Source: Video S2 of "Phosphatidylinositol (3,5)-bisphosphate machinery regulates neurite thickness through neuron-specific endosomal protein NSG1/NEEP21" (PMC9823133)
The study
The authors examine the signalling lipid PtdIns(3,5)P2, made on endosomes and lysosomes by the PIKfyve/Vac14/Fig4 complex, and the neuron-specific endosomal membrane protein NSG1 (NEEP21). They ask what each does in neurons and how the two are related, using cultured mouse neurons and CAD cells, a neuronal line that grows neurites when serum is withdrawn.

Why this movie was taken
It is part of the description of where NSG1 sits relative to proteins of the PtdIns(3,5)P2 pathway. Living CAD cells were transfected with mCherry-NSG1 (red) and GFP-TRPML1 (green), then differentiated for 24 hours; no inhibitor is mentioned. TRPML1 is an endolysosomal cation channel activated by PtdIns(3,5)P2. Red and green signal in the same pixel appears yellow. Single merged panel, Leica confocal microscope, one frame every 30 s; the printed clock runs from 00:00 to 05:00 (read as min:s). Playback 7 frames per second. Scale bar 10 µm.

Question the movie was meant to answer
How are NSG1 and TRPML1 distributed relative to each other in the cell, and how does this behave over time?

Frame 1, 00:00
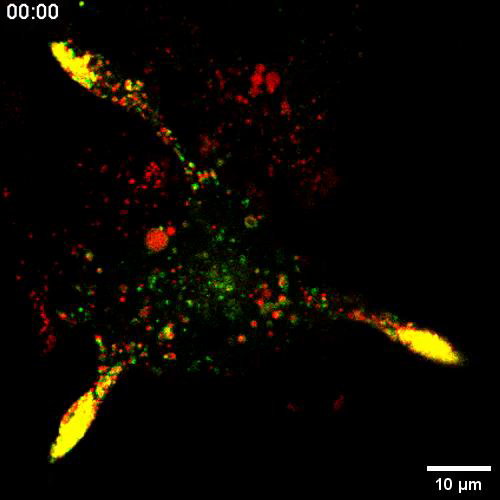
This differentiating CAD cell sorts membrane cargo through endosomes and lysosomes, and both tagged proteins mark parts of that system. In hippocampal neurons NSG1 is not a fixed resident of one compartment: it passes through early and late endosomes to lysosomes within hours, largely bypassing recycling endosomes [PMC5585371]. TRPML1 sits mainly in late endosomes and lysosomes, where PtdIns(3,5)P2 opens it to release calcium [PMC8851561]. Some overlap is therefore expected; with no inhibitor mentioned, the movie asks how much, and how stable it is.

The cell already looks polarised: three processes extend from what is probably one cell body, each ending in a swelling densely packed with both proteins. Motors probably carry endolysosomes outward along microtubules until they accumulate there. The signal in the swellings is saturated, so it shows co-enrichment but cannot prove that single vesicles carry both proteins.

The shafts and cell body are more informative. There, some vesicles carry both proteins, while others are mainly NSG1 or mainly TRPML1, and small TRPML1-rich vesicles cluster centrally. One larger vesicle carries both proteins around its rim, as expected if they share a limiting membrane. A filled NSG1 body about 3 µm across also holds weak TRPML1, several times the level in equally bright NSG1 bodies of neighbouring cells, so crosstalk is an unlikely source. It could be a degradative compartment or an overexpression aggregate. NSG1-only puncta beyond the main cell probably belong to neighbours expressing little TRPML1.

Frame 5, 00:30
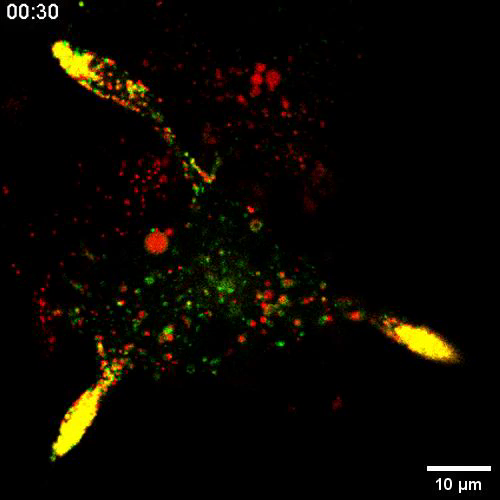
The endolysosomal system is being reorganised within 30 s, with small carriers moving more than large compartments. Most small puncta in the cell body cannot be matched one-to-one, as expected if motors shift them along microtubules between frames, though some may simply leave the focal plane. The ringed vesicle shifts about 1 µm with both proteins still around its rim, and the filled NSG1 body moves about 0.7 µm, so the large compartments are not anchored either. The mixed punctum against that body has given way to a TRPML1 punctum beside an NSG1-rich one: contact, without visible merging.

At the base of the upper process, clustered puncta give way to a bent, thread-like structure containing both proteins in unequal stretches. This could be an endosomal tubule sorting cargo, or vesicles lined up on a track. Elsewhere, mixed clusters persist with NSG1 and TRPML1 side by side, suggesting neighbouring compartments or membrane domains. All three swellings stay packed, so the cell retains its peripheral pools.

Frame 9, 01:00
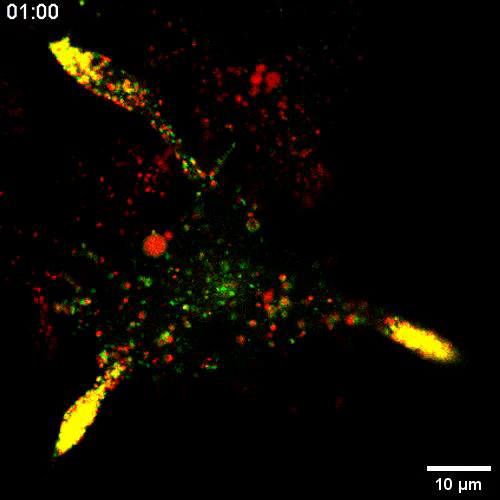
The cell keeps shuffling its small carriers while the larger compartments hold position. At the base of the upper process, the mixed thread has resolved into a row of separate puncta, some rich in NSG1 and others in TRPML1 or both. That favours vesicles queued on a microtubule, though a tubule that broke up would look the same. From the same bend, a faint TRPML1-rich strand that reached about 4 µm at 00:30 now extends about 6 µm, perhaps a tubule or carriers entering a thin side branch.

The ringed vesicle still has both proteins on its rim, and an NSG1 punctum now lies almost against it. This could be docking before fusion, but no merger is visible. The filled NSG1 body remains distinct, although the TRPML1 punctum at its edge has been replaced by a more mixed one. In the cell body, one large mixed cluster persists with NSG1 and TRPML1 side by side, so this arrangement lasts longer than a chance passing, consistent with tethered compartments or separate membrane domains.

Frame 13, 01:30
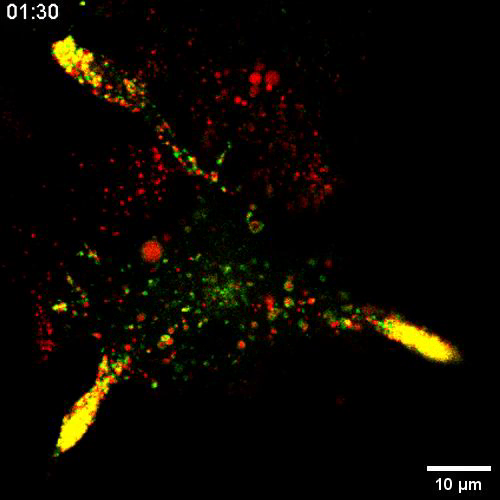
The cell begins to loosen one of its peripheral pools: the densely packed part of the upper swelling shortens from about 8 to 6 µm and separates into lumps, with NSG1-rich and TRPML1-rich compartments showing between them. Vesicles may be spreading back toward the shaft, although a focus shift could contribute. The other two swellings stay loaded.

At the bend of the upper process, the faint TRPML1-rich strand has broken up into a few discrete puncta, one of them bright and carrying both proteins. This favours carriers along a thin side branch, still about 6 µm long, over one continuous tubule. A few small puncta lie just beyond the bend toward the cell body, but 30 s sampling cannot give their direction.

The ringed vesicle has lost the NSG1 punctum beside it without a clear gain of NSG1 on its rim, while a TRPML1-rich punctum and a mixed one now sit next to it. Departure of the NSG1 punctum or a change of focus explains this at least as well as fusion. The filled NSG1 body takes a larger step, about 1.3 µm, and the gap to the NSG1 punctum beside it widens as that punctum dims, so the contact was temporary.

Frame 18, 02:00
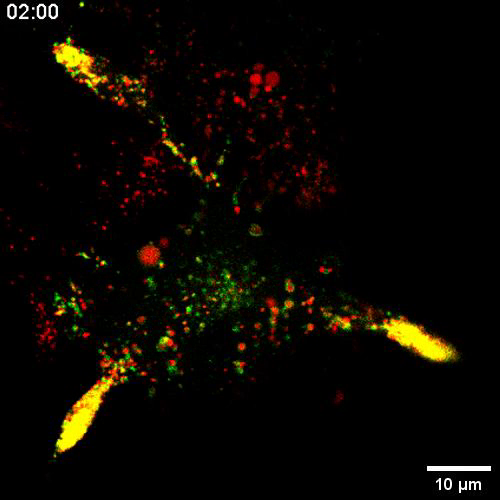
The cell has a carrier near the ringed vesicle that probably formed or arrived within this interval: an NSG1-rich punctum with a thin TRPML1-rich tail, about 5 µm long overall. It could be a tubule drawn from an endosome with the two proteins sorted into different domains, or two linked carriers. If the channels were scanned one after the other, a fast carrier would also split this way.

The ringed vesicle has lost its closest mixed neighbour without brightening, so these contacts look brief and fusion is not supported. The filled NSG1 body has drifted under 1 µm, and the smaller NSG1 compartment near it moved by the same amount, suggesting they are tethered or carried by the same cytoplasm. A mixed punctum again touches its edge.

At the left margin, a compact mixed cluster has given way to short TRPML1-rich segments among NSG1 puncta. The long-lived mixed cluster in the cell body stays together, still with separate domains. The upper swelling's packed part has shrunk by about a quarter since 01:30, with separate vesicles around it, so this pool is still dispersing or leaving focus; the other two remain packed.

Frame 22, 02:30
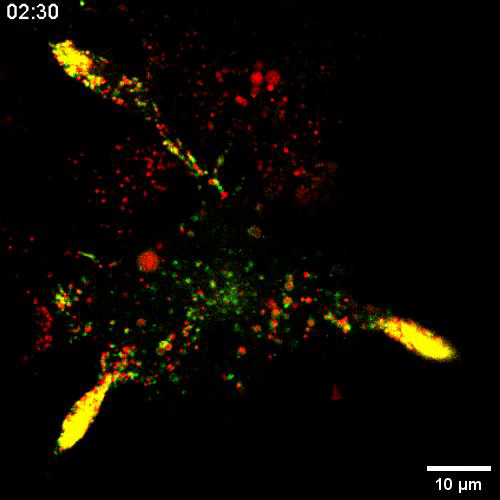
The cell's small carriers keep regrouping, and some of the changes reverse within 30 s. At the left margin, the scattered TRPML1-rich segments have given way to a compact mixed cluster again, so the earlier dispersal was probably shuttling, or a shift in focus, rather than permanent separation of the two proteins. Nearby, a short mixed element has become a straight TRPML1-rich strand about 2 µm long, with NSG1 at one end, probably a tubule or a stretched carrier.

The two-part carrier near the ringed vesicle is gone from its position. An NSG1 punctum now sits about 3 µm away, joined to the bend of the upper process by TRPML1-rich puncta. It could be the same carrier, but the sampling cannot prove that.

The long-lived mixed cluster resolves into several rounded vesicles with different protein ratios, favouring tethered neighbours over domains on one membrane. The filled NSG1 body has drifted just under 1 µm more and lost its bright mixed neighbour, another brief contact, while a fainter mixed punctum now overlaps its opposite edge. The lower and right swellings stay packed, and the upper one keeps its shorter packed part.

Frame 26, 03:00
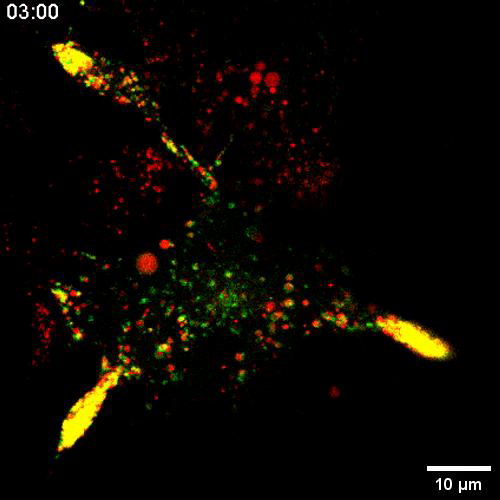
The cell's carrier traffic continues, but some partnerships are coming apart. Where the ringed vesicle sat, a faint TRPML1 ring now lies beside a separate NSG1 patch just over 1 µm away. The NSG1 I assigned to its rim may therefore have belonged partly to an overlapping compartment, although motion between channel scans, sorting into separate membranes or a focus shift remains possible.

The filled NSG1 body has barely moved, while its smaller neighbour, now much brighter and with a small mixed punctum at its side, lies about 1 µm farther from it. This weakens my suggestion that the two are tethered.

At the lower process, the crowd of puncta outside the neck has thinned while the neck looks fuller, perhaps because carriers entered it, though direction is unresolved. At the upper bend, the NSG1 punctum has left its outlying position and an NSG1-rich spot lies about 2.5 µm nearer the shaft, possibly the same carrier; the side branch again holds a thin, TRPML1-containing strand. The left-margin cluster has stretched into a chain, whereas the long-lived mixed cluster persists. The lower and right swellings stay packed, and the upper one is little changed.

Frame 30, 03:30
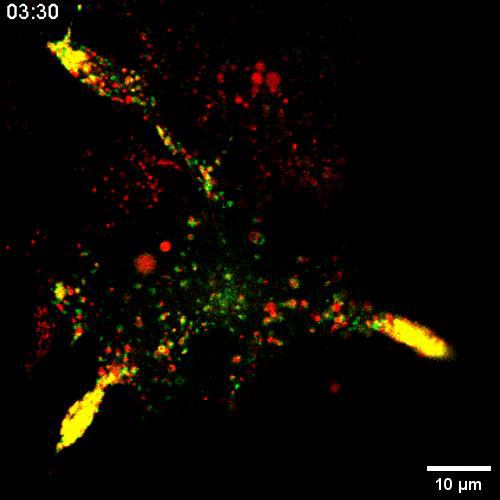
The cell's carriers redistribute within its processes, and two of the changes I read at 03:00 now look less lasting. The ringed vesicle appears as two overlapping rings, one NSG1 and one TRPML1, offset by about 0.9 µm. NSG1 lay on the opposite side of the TRPML1 ring before, so a single moving vesicle scanned in one channel after the other would fit better than lasting separation, although two touching vesicles are possible.

At the lower process, NSG1-rich and mixed puncta crowd outside the neck again, suggesting shuttling across it rather than net entry. Between the lower and right processes, puncta of both proteins are spreading into a zone that was empty until 01:00, now reaching about 5 µm beyond their first limit. Organelles probably follow an edge of the cell body that is moving or flattening there.

The upper swelling has loosened a little more, with separate vesicles behind it and a thin extension, carrying both proteins, at its tip. At the bend, the thread is again a group of mixed puncta. Near the base of the right process, two NSG1-rich compartments now touch. The filled NSG1 body hardly moves, its smaller neighbour has lost the mixed punctum, and the long-lived cluster persists.

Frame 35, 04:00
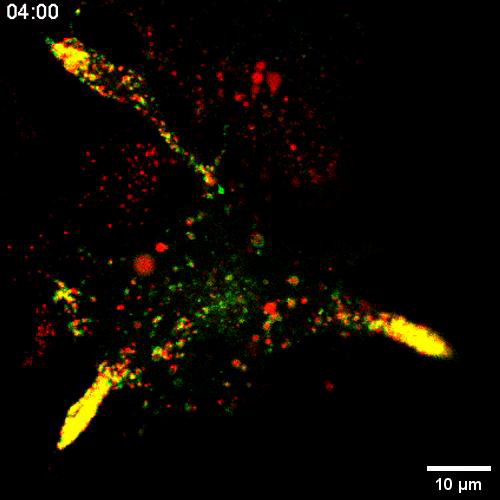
The cell may have fused two endosomal compartments near the base of the right process. The two NSG1-rich bodies that touched at 03:30 have given way to one round, brighter body about 2 µm across, with mixed vesicles against it. Fusion would explain this, but the bodies could also have overlapped as one came into focus.

The ringed vesicle's two rings are now only about 0.5 µm apart instead of 0.9, which supports NSG1 and TRPML1 sharing one membrane on a vesicle that moved between channel scans, though two touching vesicles remain possible.

In the upper process, mixed puncta now fill most of the gap between shaft and swelling, so carriers link the two pools along what is probably a microtubule track. The thin extension at the swelling's tip is no longer visible, so it was short-lived or left focus. At the bend, a bright, almost purely TRPML1 carrier sits beside an NSG1-rich one, so the proteins still partly segregate.

The lower neck is packed again with mixed puncta outside it. Puncta have become more numerous in the zone between the lower and right processes, as if the cell body were occupying it. The left-margin cluster has spread into branches. The filled NSG1 body barely moves and keeps its weak TRPML1 signal.

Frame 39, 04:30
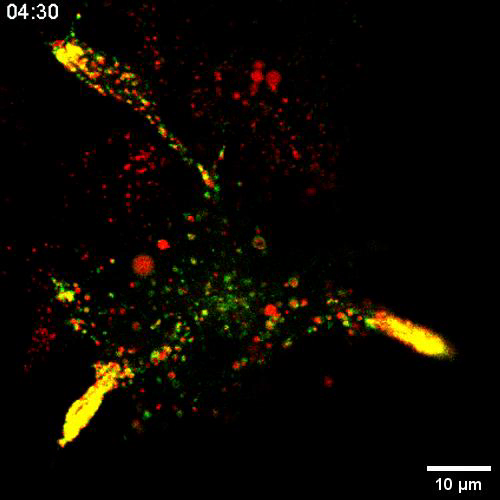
The cell's ringed vesicle now gives the clearest evidence so far that NSG1 and TRPML1 share a limiting membrane. After moving less than 1 µm, it shows one nearly complete rim carrying both proteins, which weakens the two-vesicle alternative. An NSG1 punctum again lies just outside it, without visible fusion.

At the lower process, scattered puncta have gathered against a fuller, broader neck. Carriers may have moved toward the swelling, but earlier reversals make this more likely another phase of shuttling. At the left margin, one cluster has compacted around a mixed core while the other has loosened into a short row, so neighbouring groups reorganise independently.

In the upper process, a dimmer TRPML1 punctum now lies about 1 µm from where the bright carrier sat at the bend, probably the same one shifted or partly out of focus. A discrete carrier with NSG1 and TRPML1 at different ends occupies the side branch, which supports carrier traffic there, but its origin is unresolved. The upper swelling's packed core is small, and TRPML1-rich puncta extend from its tip. The large NSG1 body at the base of the right process stays round and bright, so that change was not a flicker. The filled NSG1 body remains nearly stationary, with weak TRPML1 still in it.

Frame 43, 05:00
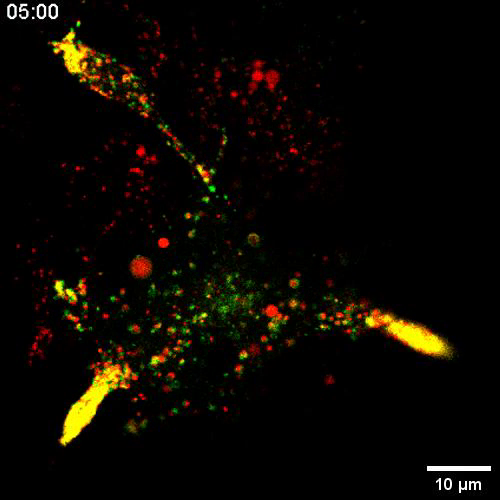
The cell reshapes its peripheral pools. The upper swelling's packed part now runs into two projections at its tip, both carrying both proteins, so its vesicles follow a tip that is probably extending or branching. The part of the right swelling nearest the cell body, about 3-4 µm long, has loosened into NSG1-rich and mixed compartments, while the lower neck has widened into a dense fan with distinct puncta at its edge. These pools therefore consist at least partly of separate vesicles, probably exchanging with the cell body, although a focus shift could contribute. Endolysosomes also reach farther into the once-empty zone beside the lower process.

The ringed vesicle has moved about 1 µm and dimmed, yet both proteins still follow one rim, strengthening the case for a shared membrane. Its adjacent NSG1 punctum is gone, again without visible fusion.

In the upper process, a gap reopens between swelling and shaft, a TRPML1 carrier is bright again at the bend, and the side branch holds a string of TRPML1-rich and mixed puncta. The filled NSG1 body has moved only about 0.5 µm. Over five minutes, NSG1 and TRPML1 therefore overlap partially: many compartments carry both in different proportions, others mainly one, and small carriers rearrange continually.

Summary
The differentiating CAD cell distributes NSG1 and TRPML1 through a mobile endolysosomal network, with dense pools at the ends of three processes and sparser compartments in the cell body. At 00:00 some vesicles carry both proteins and others mainly one, and this mixture persists to 05:00. Small carriers regroup within 30 s, probably along microtubules. Groups at the lower neck and left margin disperse and gather repeatedly, and strings of carriers change along the upper process and its side branch, about 6 µm long. The packed part of the upper swelling loosens from 01:30, falling from about 18 to 8-12 µm² by 04:00-05:00, and its tip sends out projections at 03:30 and 05:00.

The ringed vesicle carries both proteins on what is probably one membrane, visible from 00:00 and clearest at 04:30-05:00; the split at 03:00-04:00 fits motion between channel scans. The filled NSG1 body holds weak TRPML1 and drifts about 5 µm in all. Brief contacts were common. One possible fusion, of two NSG1 bodies near the right process, falls between 03:30 and 04:00.

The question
NSG1 and TRPML1 overlap partially. Both are strongly enriched in the process swellings throughout. In the cell body and shafts, shared vesicles lie among NSG1-rich and TRPML1-rich ones. This pattern lasts from 00:00 to 05:00 even as individual carriers rearrange, so the proteins neither merge fully nor separate. Partial overlap fits other work in which NSG1 passes through early and late endosomes to lysosomes [PMC5585371].

The movie answers the question partly. The mixed distribution is clear in 00:00, 02:30 and 05:00, and the shared rim is best at 04:30-05:00. Saturation hides single vesicles in the swellings, and 30 s sampling prevents reliable tracking. Possible delay between channel scans also limits judgement of shared membranes. One cell overexpressing both proteins cannot establish how much overlap is normal, or whether PtdIns(3,5)P2 controls it.

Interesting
The cell body's contents shift together away from the upper process: the filled NSG1 body, central TRPML1 cluster, long-lived mixed cluster and ringed vesicle move about 5, 3.5, 4 and 2.5 µm, while neighbours' NSG1 bodies move under 0.5 µm. From 01:30, puncta also enter a previously empty zone between the lower and right processes, reaching 6-9 µm beyond their first limit by 05:00. The cell body may be translocating or spreading there. Confidence in the shift is high, in the cause low; membrane and nuclear markers would test it.

The lower and right pools' outer ends shift about 2-3 µm toward the cell body. The processes may be shortening, or vesicles may be leaving the tips. Confidence is moderate; image a membrane dye, and photoactivate tagged vesicles in the tips to follow their direction.

The filled NSG1 body is not free of TRPML1: a weak, fairly even signal extends to its edge in every frame, several times that of equally bright NSG1 bodies in neighbouring cells. It could be a degradative endolysosome with NSG1 in its lumen, or an overexpression aggregate. Confidence in the signal is fairly high, in identity low. Single-label controls, LysoTracker, LAMP1 staining, photobleaching recovery and electron microscopy would help distinguish these.

